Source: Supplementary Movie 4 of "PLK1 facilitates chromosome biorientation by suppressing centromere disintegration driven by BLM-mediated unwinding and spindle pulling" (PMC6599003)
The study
The authors inhibit PLK1 in cultured human cells, mainly RPE1 (hTERT-immortalised), and follow chromosomes through mitosis. They also deplete the DNA translocase PICH or the DNA helicase BLM by siRNA to test whether these proteins matter when PLK1 is inactive.

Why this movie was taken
It is one of three movies (4 to 6) comparing RPE1 cells given control, PICH or BLM siRNA, all treated with the PLK1 inhibitor BI2536. The caption does not say which is which; from the order, this is probably the control siRNA cell. A single cell is shown in one greyscale panel. The signal is DNA, most likely the live dye SiR-DNA used for the paper's live imaging. Widefield fluorescence; in-focus planes were picked from z-stacks. The printed clock runs from 00:00 to 03:58, apparently h:min, with 35 frames, so about 7 min apart. No scale bar is visible in the frames supplied.

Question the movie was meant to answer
How do the chromosomes of a PLK1-inhibited cell with this siRNA treatment behave over time, and how are they arranged at each stage?

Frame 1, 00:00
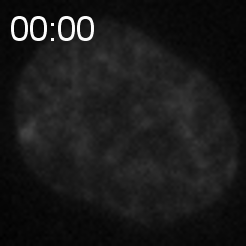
This RPE1 cell is still in interphase, probably G2 since it was chosen for filming into mitosis, and its genome remains decondensed inside an intact-looking nucleus. The DNA dye gives weak, mottled signal within a smooth oval boundary, with no separate chromosome threads. The darker interior areas are probably nucleoli, which hold little DNA. The one dense clump at the nuclear edge is compact heterochromatin, possibly the inactive X, as RPE1 cells are female.

Normally, condensin and topoisomerase II turn this chromatin into compact chromosomes, the envelope breaks down, and a bipolar spindle captures sister kinetochores and aligns them at a metaphase plate. PLK1 drives centrosome maturation and separation and helps stabilise kinetochore–microtubule attachments. In other work, BI2536 typically leaves cells with monopolar spindles and a checkpoint arrest in prometaphase. PICH, a translocase that binds PLK1, and the helicase BLM, which PICH recruits, are best known for acting on stretched centromeric DNA threads in anaphase. The experiment asks whether they also act on chromosomes when PLK1 is silent.

This cell, probably the control siRNA case, should contain both proteins. Only DNA is labelled, so spindle, kinetochore and PICH/BLM behaviour must be inferred from how the chromosomes condense and arrange themselves.

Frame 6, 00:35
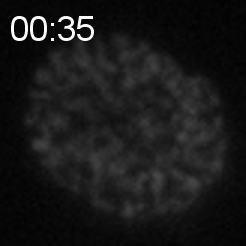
The cell has entered mitosis and reached late prophase: its chromatin is folding into separate chromosomes. For about the first 20 minutes the chromatin stays nearly smooth while the nucleus turns, carrying the dense clump round with its edge. The texture coarsens by 00:28, and at 00:35 short, thick threads are resolved, many of them along the nuclear periphery, where prophase chromosomes usually remain tethered to the envelope. This confirms the earlier guess of G2.

Rising cyclin B–CDK1 activity probably drives the change, with condensin II, the nuclear condensin, doing the early folding. PLK1 helps activate condensin II and promotes mitotic entry in other work, yet BI2536 has not blocked visible condensation here.

The nuclear outline has become smaller, rounder and scalloped, suggesting that the envelope is about to break down or has just done so; a DNA dye cannot tell which. The chromosomes show no spindle-driven arrangement yet, so attachment defects cannot be judged.

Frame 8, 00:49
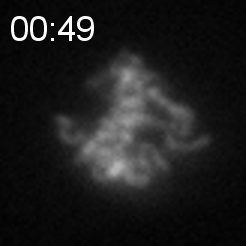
The cell has broken down its nuclear envelope and is in prometaphase, with spindle microtubules now probably gathering its chromosomes. By 00:42 the smooth nuclear boundary is gone and the chromosomes form a ragged ring around a DNA-poor centre. In other human cells, such a ring surrounds the nascent spindle, whose microtubules exclude chromosome arms from its core.

Within the next 7 minutes, most chromosomes draw into a narrow, plate-like band, leaving a few as thick, bent threads on both sides, more on one. The stronger DNA signal fits continued compaction, with chromosomes also overlapping in the band.

This rapid alignment suggests at least a partly bipolar spindle, so the monopolar outcome I anticipated looks less likely here. BI2536 may have left enough PLK1 activity for centrosome separation, or PLK1-independent motors such as Eg5 may have sufficed. A tilted or edge-on monopolar rosette remains possible without a spindle marker. The outliers may be late arrivals or poorly attached chromosomes.

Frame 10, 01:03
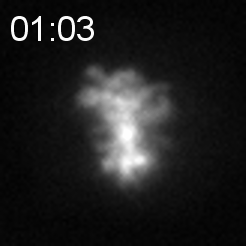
The cell is completing much of its congression: its spindle is bringing the stray chromosomes in from both sides of the forming plate. At 00:56 the central band has become denser, but a few chromosomes still lie apart as short rods or faint threads on either side. By 01:03 no clearly separate ones remain, though some could have left the chosen focal plane.

Inward movement from opposite sides strengthens the case for a bipolar spindle over an edge-on monopolar rosette. Outlying chromosomes are probably carried along microtubules by the motor CENP-E, with chromokinesins pushing their arms, before end-on attachments form. These steps evidently tolerate the PLK1 inhibition achieved here.

The plate is uneven: chromosomes pack tightly along much of its length but splay to both sides at one end, so this is late prometaphase. The strongest DNA signal probably reflects overlapping, compact chromosomes. Alignment does not show that attachments are stable under tension, a step PLK1 supports in other work.

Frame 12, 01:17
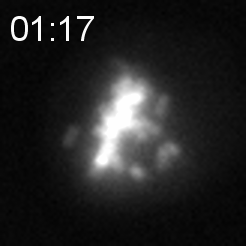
The cell has packed most of its chromosomes into a compact metaphase-like plate, but several now lie apart from it, about 35 minutes after envelope breakdown. At 01:10 the chromosomes still form one broad, frayed band, with two slender projections reaching toward one pole. By 01:17 the plate is narrower, denser and tilted, probably because the spindle has rotated, while at least three separate bodies lie on that same side and one faint body on the other.

No separate chromosomes could be seen at 01:03 or 01:10, so the cell probably came close to full alignment and is now starting to lose it. Some outliers may have left the plate after the projections seen at 01:10, but 7-minute sampling and changing focus cannot exclude chromosomes that never joined it.

Loss from the plate would fit weak kinetochore–microtubule attachments: in other work, PLK1 phosphorylates BUBR1 so that PP2A-B56 binds and stabilises them (PMC7156385). Centromere failure under spindle pulling is another possibility. Unattached kinetochores on the outliers would probably keep the checkpoint active; no anaphase separation is visible.

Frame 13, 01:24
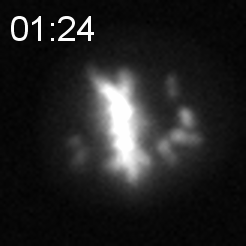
The spindle has tightened its plate while leaving a set of chromosomes stranded on the polar sides, so this cell now holds two distinct chromosome populations. The plate has become straighter and denser and has swung by roughly 35–40°; its outliers have shifted in the same rotational direction. This suggests that the whole spindle turned, probably through cortical dynein pulling on astral microtubules, with the outliers still attached to it or confined around it.

At least four bodies now form a loose arc beyond one face of the plate, with two faint ones beyond the other. The arc may curve around a spindle pole, as dynein or pole-directed attachments would produce. The broad projection seen at 01:17 is gone, but whether it rejoined the plate or separated is unclear; the higher outlier count may also reflect focus.

Efficient alignment of most chromosomes argues against general spindle failure. Weak attachment or damaged centromeres remain possible, and DNA alone cannot distinguish whole chromosomes from chromatids or fragments.

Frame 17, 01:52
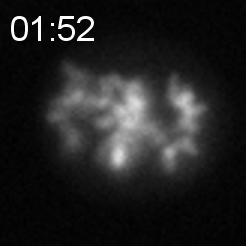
The metaphase plate is collapsing: the spindle is losing chromosomes from its equator toward both poles, so early alignment was achieved but could not be maintained. Through 01:38 a dense plate persists while chromosomes accumulate beyond both faces. By 01:45 one end has splayed and only part of the plate remains compact, and at 01:52 a ragged central cluster lies between two polar arcs. This sustained build-up makes focus alone an unlikely explanation for the outliers.

The arcs curve around DNA-poor regions that probably contain the spindle poles, supporting continued bipolarity. Normal anaphase is unlikely, because no two matching sister sets separate and many chromosomes stay in the middle.

Weak kinetochore attachments could cause this, but collapse after alignment also fits centromeres failing under spindle pulling. PICH and BLM, presumably present, could contribute by unwinding centromeric DNA when PLK1 is inactive; this cell alone cannot test that. Premature sister separation is another possibility, although in other work PLK1 inhibition tends to preserve arm cohesion.

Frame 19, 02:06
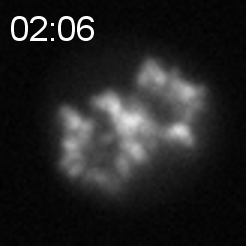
The spindle now holds chromosomes in three groups, an equatorial band and an arc beyond each face, and has turned them together by roughly 50°. At 01:59 the central band again looks narrow and dense, so some of the splaying at 01:52 was probably tilt. The plate is nevertheless still losing chromosomes: the equatorial zone held more than half of the visible DNA at 01:24, about a third at 01:52 and under a third now. By 02:06 the band is looser, with gaps and bent ends, while both polar arcs are prominent around DNA-poor hollows.

That the three groups keep their order as they turn supports a persistent bipolar spindle, with the arcs probably wrapped around its poles. The arcs do not move farther apart, so there is no sign of anaphase spindle elongation, and the cell probably remains under checkpoint arrest.

Some chromosomes apparently still resist poleward displacement, perhaps because their centromeres or attachments have not yet failed. Dye signal cannot show whether the arc chromosomes carry disrupted centromeres or simply lack stable attachments, nor whether material is exchanged between groups.

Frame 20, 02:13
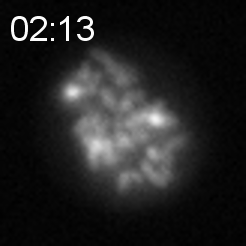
The spindle has swung by roughly a right angle in 7 minutes, in projection, but still carries its chromosomes in three groups along its new axis. A looser equatorial band crosses the middle of the mass, roughly perpendicular to that axis, with a polar group beyond each face. The order of the groups is therefore kept while the whole apparatus turns, tilts, or both.

The groups are harder to tell apart than at 02:06. The equatorial band is ragged and gapped, with strong signal near both ends, and it merges in part with the neighbouring polar groups. Tilt toward the viewer could do this by overlapping the groups. The visible share of DNA at the equator has not clearly fallen since 02:06, so this frame gives no evidence of further plate loss by failing centromeres or unstable attachments.

The compact bright clumps are probably overlapping or end-on chromosomes rather than newly condensed DNA. No paired sister masses separate and no nuclei re-form, so the cell apparently remains arrested in mitosis.

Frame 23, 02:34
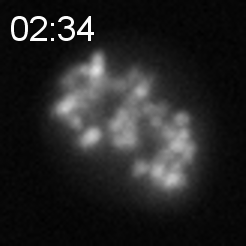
The cell shows its three chromosome groups clearly again, so the bipolar spindle probably persisted while tumbling. At 02:20 the chromosomes overlap in one compact mass, as expected if the spindle axis tilted toward the viewer. By 02:27 they form curved bands around DNA-poor spaces, and at 02:34 two polar groups flank a central cluster.

The equator shows only a short, irregular cluster with a thin extension, while much of the visible DNA lies in the polar groups. Only about a quarter of the DNA now lies in the equatorial zone, down from more than half at 01:24. Whether loss has continued since 02:06 is unclear, because tilt and out-of-plane chromosomes change the visible share from frame to frame. The dense plate has not re-formed, which fits either lasting attachment failure or centromeres too damaged to support congression.

Nearly two hours after envelope breakdown, the chromosomes remain condensed. RPE1 cells normally reach anaphase within about half an hour, so prolonged checkpoint arrest remains likely.

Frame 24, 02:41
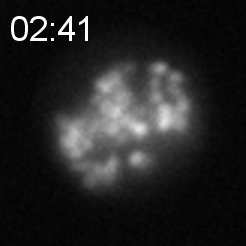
The spindle has swung again, by about 70° in 7 minutes if it took the shorter way round, and still keeps its chromosomes in three groups: a central band and a cluster beyond each face. The band again lies roughly across the line joining the polar clusters, as expected if all three remain tied to one bipolar spindle. Such large swings probably reflect unbalanced cortical dynein pulling on astral microtubules. In other work, acute PLK1 inhibition raises cortical NuMA and dynein–dynactin in HeLa cells, and NuMA in RPE1 cells too (PMC6240335).

The central band is longer and broader than the short cluster at 02:34. Tilt may have hidden part of it then, or may overlap the groups now, since the whole mass is about an eighth shorter; some return from the poles cannot be excluded. One compact body sits apart, between the equator and one polar cluster, possibly an unattached or one-sidedly attached chromosome.

The polar clusters have not moved farther apart and chromosomes remain condensed, so there is still no sign of anaphase or mitotic exit.

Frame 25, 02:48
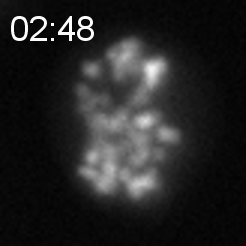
The spindle has swung again, by roughly 50–55°, and probably still holds its chromosomes in an equatorial zone flanked by two polar groups, though the boundaries are less distinct. One polar group curves around a DNA-poor hollow that probably contains spindle microtubules, while on the other side the middle zone merges with the opposite group.

The equatorial chromosomes no longer form the continuous band seen at 02:41: they are now a gapped, weaker field with two compact bodies near one end. This fits further loosening of the plate, but spindle tilt and overlap could produce the same change, so I would not count it as new loss.

A broad, faint strand links one polar clump to the middle. It is probably an out-of-focus chromosome or arm; the ultrafine bridges that PICH coats escape DNA dyes in other work.

The whole mass is about an eighth longer than at 02:41, which returns it to its length and polar spacing at 02:34. This fits a spindle swinging back toward the focal plane better than anaphase elongation. The chromosomes remain condensed, so arrest probably continues.

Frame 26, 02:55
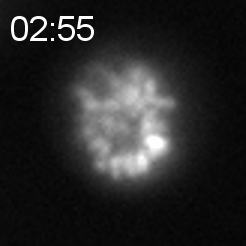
The spindle has probably tilted toward the viewer again, so its chromosomes now project as a shorter, rounder mass instead of a row of three groups. The mass has lost about a quarter of its length in 7 minutes with little change in width. Its chromosomes form a horseshoe around a weaker centre, closed on one side by an irregular band with projecting arms. A polar group encircling a spindle pole would look like this seen partly end-on, and the haze inside fits chromosomes at other depths.

Spindle shortening, or collapse toward one pole, would also make the mass more compact. The similar compaction at 02:20, followed by the return of three groups, makes tilt more likely; later frames should decide.

The very bright clump on the rim is probably several chromosomes stacked in depth. Chromosome arms remain condensed and no sister masses separate, so mitotic arrest probably continues. Equatorial loss cannot be judged from this view.

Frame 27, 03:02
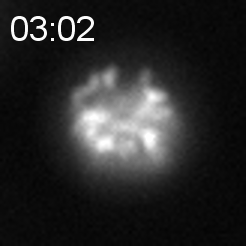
The cell remains in mitosis with condensed chromosomes, but its spindle axis can no longer be read with confidence. Two uneven groups, each containing compact bright clumps, now flank a weaker middle zone. A fainter curved chain of chromosomes lies beyond one group, and short arms project at the rim. No dense equatorial band is visible between the groups.

The flanking groups could be the two polar populations around a largely emptied equator, or opposite sides of a chromosome shell around a tilted spindle. The haze between and below them shows that much DNA lies at other depths. The mass has not lengthened again, so this frame neither confirms the tilt I favoured at 02:55 nor excludes spindle shortening.

The single bright clump has given way to several within 7 minutes, which fits chromosomes regrouping or overlapping differently rather than new condensation. The groups are unequal, joined by DNA and not moving apart as matched sister sets, so arrest is still likelier than anaphase. Whether failed centromeres or weak attachments scattered them remains unresolved.

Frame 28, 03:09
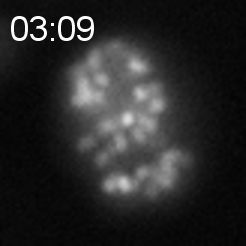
The spindle has probably swung back closer to the focal plane, and its chromosomes are again spread along a long axis, with the mass about 40% longer than at 03:02. This return supports the tilt I favoured at 02:55 over lasting spindle shortening. One polar group forms an open ring around a DNA-poor space that probably contains a spindle pole. An arc lies at the opposite end, beyond a second DNA-poor gap.

Between them, the equator holds scattered, separate bodies, with no continuous band in this focal plane. About a quarter of the DNA lies in the equatorial zone, much as at 02:34 and 02:48, so a disordered equatorial population persists although the dense plate is gone. The compact bodies could be whole chromosomes, chromatids or fragments.

The lengthening could include some real spindle elongation, but the mass is no longer than at 02:34, the end groups are unequal, many bodies remain between them and no nuclei re-form, so ordered anaphase is unlikely. Centromere failure and weak attachment both still fit.

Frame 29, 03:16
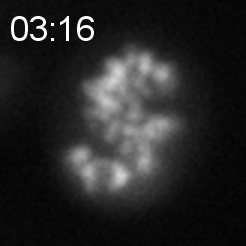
The spindle has probably swung again, by roughly 35° in 7 minutes, while holding its chromosomes in two curved end groups and a loose middle zone. Each end group again bends around a DNA-poor space, fitting chromosomes gathered around two persistent poles. The distance between these groups is almost unchanged, so the lengthening at 03:09 gains no support as the start of anaphase elongation.

Chromosomes between them now form an irregular, weakly connected field that extends toward both end groups, rather than the separate bodies seen before. A disordered equatorial population therefore probably remains, although overlap could make it look continuous. It is still far from the dense plate of 01:24, with about half the share of DNA in the equatorial zone.

With chromosomes condensed and the end groups unequal, the cell probably remains arrested. Continued poleward crowding still fits either centromere failure or unstable attachments; this frame does not separate them.

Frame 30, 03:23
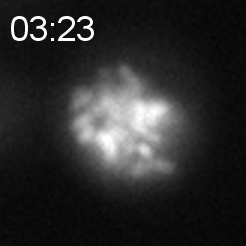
The spindle has probably tipped toward the viewer again, stacking its chromosomes into one compact, roughly round mass. Within 7 minutes the mass has lost about a fifth of its length, and the two curved end groups can no longer be told apart. The stronger signal in a few clumps and the haze between them fit chromosomes overlapping in depth, as at 02:20 and 02:55, rather than sudden extra condensation. On one side, chromosomes surround a small DNA-poor hole, perhaps part of a polar group viewed partly down the spindle axis.

Real spindle shortening or collapse of the poles toward each other would look similar, and becomes more plausible late in a long arrest; a return to the elongated form would argue against it.

Finger-like arms still project from the rim and no smooth nuclei form, so the chromosomes remain condensed and arrest probably continues. This view says nothing reliable about how many chromosomes remain at the equator, or whether centromeres or attachments failed.

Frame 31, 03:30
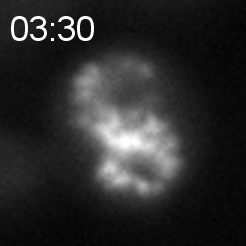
The spindle has swung back toward the focal plane with its long form intact, which argues against the lasting shortening or pole collapse I kept open at 03:23. The chromosome mass is again about a fifth longer and now makes a figure of eight: two DNA-poor hollows, each probably holding a half-spindle and its pole, with chromosomes curving around them. Microtubules probably exclude chromosome arms from these spaces. One loop is compact and nearly closed; the other is wider and fainter, through fewer chromosomes or poorer focus.

A dense band crosses the waist between the hollows, so the equator still appears to hold chromosomes, about a third of the visible DNA. Some of that signal could instead come from the two polar shells overlapping where they meet.

The loops remain joined, unequal and condensed, without separating sister sets, so arrest probably continues. Persistent bipolarity makes spindle failure an unlikely cause of the scattering, but centromere failure and weak attachment both remain possible.

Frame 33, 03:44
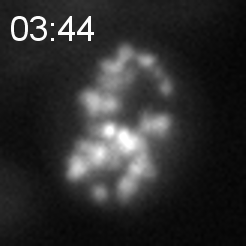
The bipolar spindle has kept its two-hollow arrangement, and chromosomes still gather at its waist, although the band there now looks less continuous. At 03:37 a continuous band crosses the waist. By 03:44 the signal is strongest in two compact bodies with a narrow gap, and separate chromosome clusters lie on either side of the wider hollow. The equatorial zone holds nearly the same share of DNA in both frames, just under a third, so the gaps do not show that chromosomes have left it. The spindle turned by roughly 35°, almost all of it before 03:37.

Chromosomes around the wider hollow now appear as a sparse chain of short bodies, so the faintness of that loop at 03:30 was partly poor focus. Sharper focus probably also exposes the gaps at the waist. The bodies could be whole chromosomes, chromatids or fragments.

The mass is only slightly longer, within what tilt allows, and remains condensed without matched sister sets, so arrest probably continues. Centromere failure and weak attachments remain unresolved.

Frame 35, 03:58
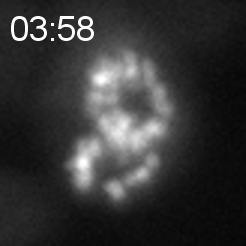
The cell ends the movie still in mitosis, with a bipolar spindle that apparently holds a residual equatorial population between two polar shells. A broad cluster crosses the waist at 03:51 and remains, thick and uneven, at 03:58; about a quarter of the visible DNA lies in this equatorial zone. The spindle barely turns over these 14 minutes and does not lengthen. Chromosomes nearly encircle one DNA-poor hollow, while around the other they form a rod and a curved chain separated from the equator by gaps.

More than three hours after envelope breakdown, chromosomes remain condensed, without anaphase or nuclear re-formation, consistent with checkpoint arrest. Overall, the cell aligned most chromosomes within about half an hour, then failed to keep many there. Weak attachments or centromeres disrupted by PICH–BLM activity could explain this; a lasting plate in the PICH- or BLM-depleted cells would favour the latter.

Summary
This RPE1 cell built chromosomes and apparently a bipolar spindle despite BI2536, but failed to keep its chromosomes aligned. It left interphase with decondensed chromatin (00:00), condensed threads by 00:35 and lost its nuclear boundary by 00:42. Most chromosomes reached a plate by 00:49, and stray ones came in from both sides, leaving none clearly separate at 01:03 and 01:10. In other work, motors and kinetochore microtubules drive this alignment, and PLK1 helps stabilise the attachments.

Alignment then deteriorated. Chromosomes lay outside the plate by 01:17, 35 minutes after breakdown, and formed a polar arc by 01:24. The equatorial zone held more than half of the visible DNA until 01:24, about a third by 01:52 and a quarter to a third from 02:06 onward. The spindle tumbled, and tilt repeatedly hid or restored the three-group arrangement. By 03:30 the chromosomes surrounded two DNA-poor hollows, with an uneven band between them that was still present at 03:58. No ordered anaphase or nuclear re-formation occurred, so the spindle checkpoint probably held the cell in mitosis for over three hours.

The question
The movie answers the descriptive question. The chromosomes condense and align (00:35–01:10), coexist as a dense plate with polar outliers (01:24), then redistribute into an equatorial group and two polar groups (02:06, 02:41). They end as two curved shells around hollows with a residual central band (03:30, 03:58). Most of the plate is lost between 01:24 and 02:06; later ups and downs at the equator are no larger than tilt and focus could cause.

The movie alone does not explain the cause. In the two companion siRNA movies, also with BI2536, individual cells keep compact plates for about one to over two hours, with at most a stray chromosome and no polar shells. If this cell is the control, as the order suggests, PICH and BLM are needed for the scattering, which favours centromere failure over weak attachments alone. Later work finds that PLK1 restrains BLM, and that without PLK1 activity BLM unwinds centromeric DNA and centromeres break (PMC12373852). Ordinary loss of sister cohesion in a long arrest is less likely: RPE1 cells held by CENP-E inhibition took about six hours to scatter (PMC3149067). Attachment defects may still contribute, and a few cells without labelled centromeres are not proof.

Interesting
First, the spindle apparently made large swings, about 50° (01:59–02:06), 70° (02:34–02:41) and 50–55° (02:41–02:48), then barely turned after 03:37. PLK1 inhibition may unbalance cortical pulling, since it raises cortical NuMA in RPE1 cells (PMC6240335). I am moderately sure of the rotation, but not of the cause. Labelled centrosomes and tubulin filmed in 3D, with dynein or NuMA perturbed, would test it.

Second, displaced chromosomes curved around DNA-poor hollows rather than packing at a point (02:06, 03:30, 03:58). In another movie of the study, a bright pole-like spot lies within such a polar group or at its inner edge, so each hollow probably holds a half-spindle. Microtubules or polar ejection forces may exclude arms while kinetochores stay tethered. Tubulin and kinetochore labels, with depletion of the chromokinesins KID and KIF4A, would test this.

Third, early outliers were more prominent beyond one face of the plate (01:17–01:45), but by 01:52 the other face held at least as many. The half-spindles may pull or hold chromosomes unequally at first, perhaps because their centrosomes differ in age. My confidence is low, because focal-plane choice could produce the bias. Counts in full z-stacks of many cells, with old and new centrosomes marked, would decide.

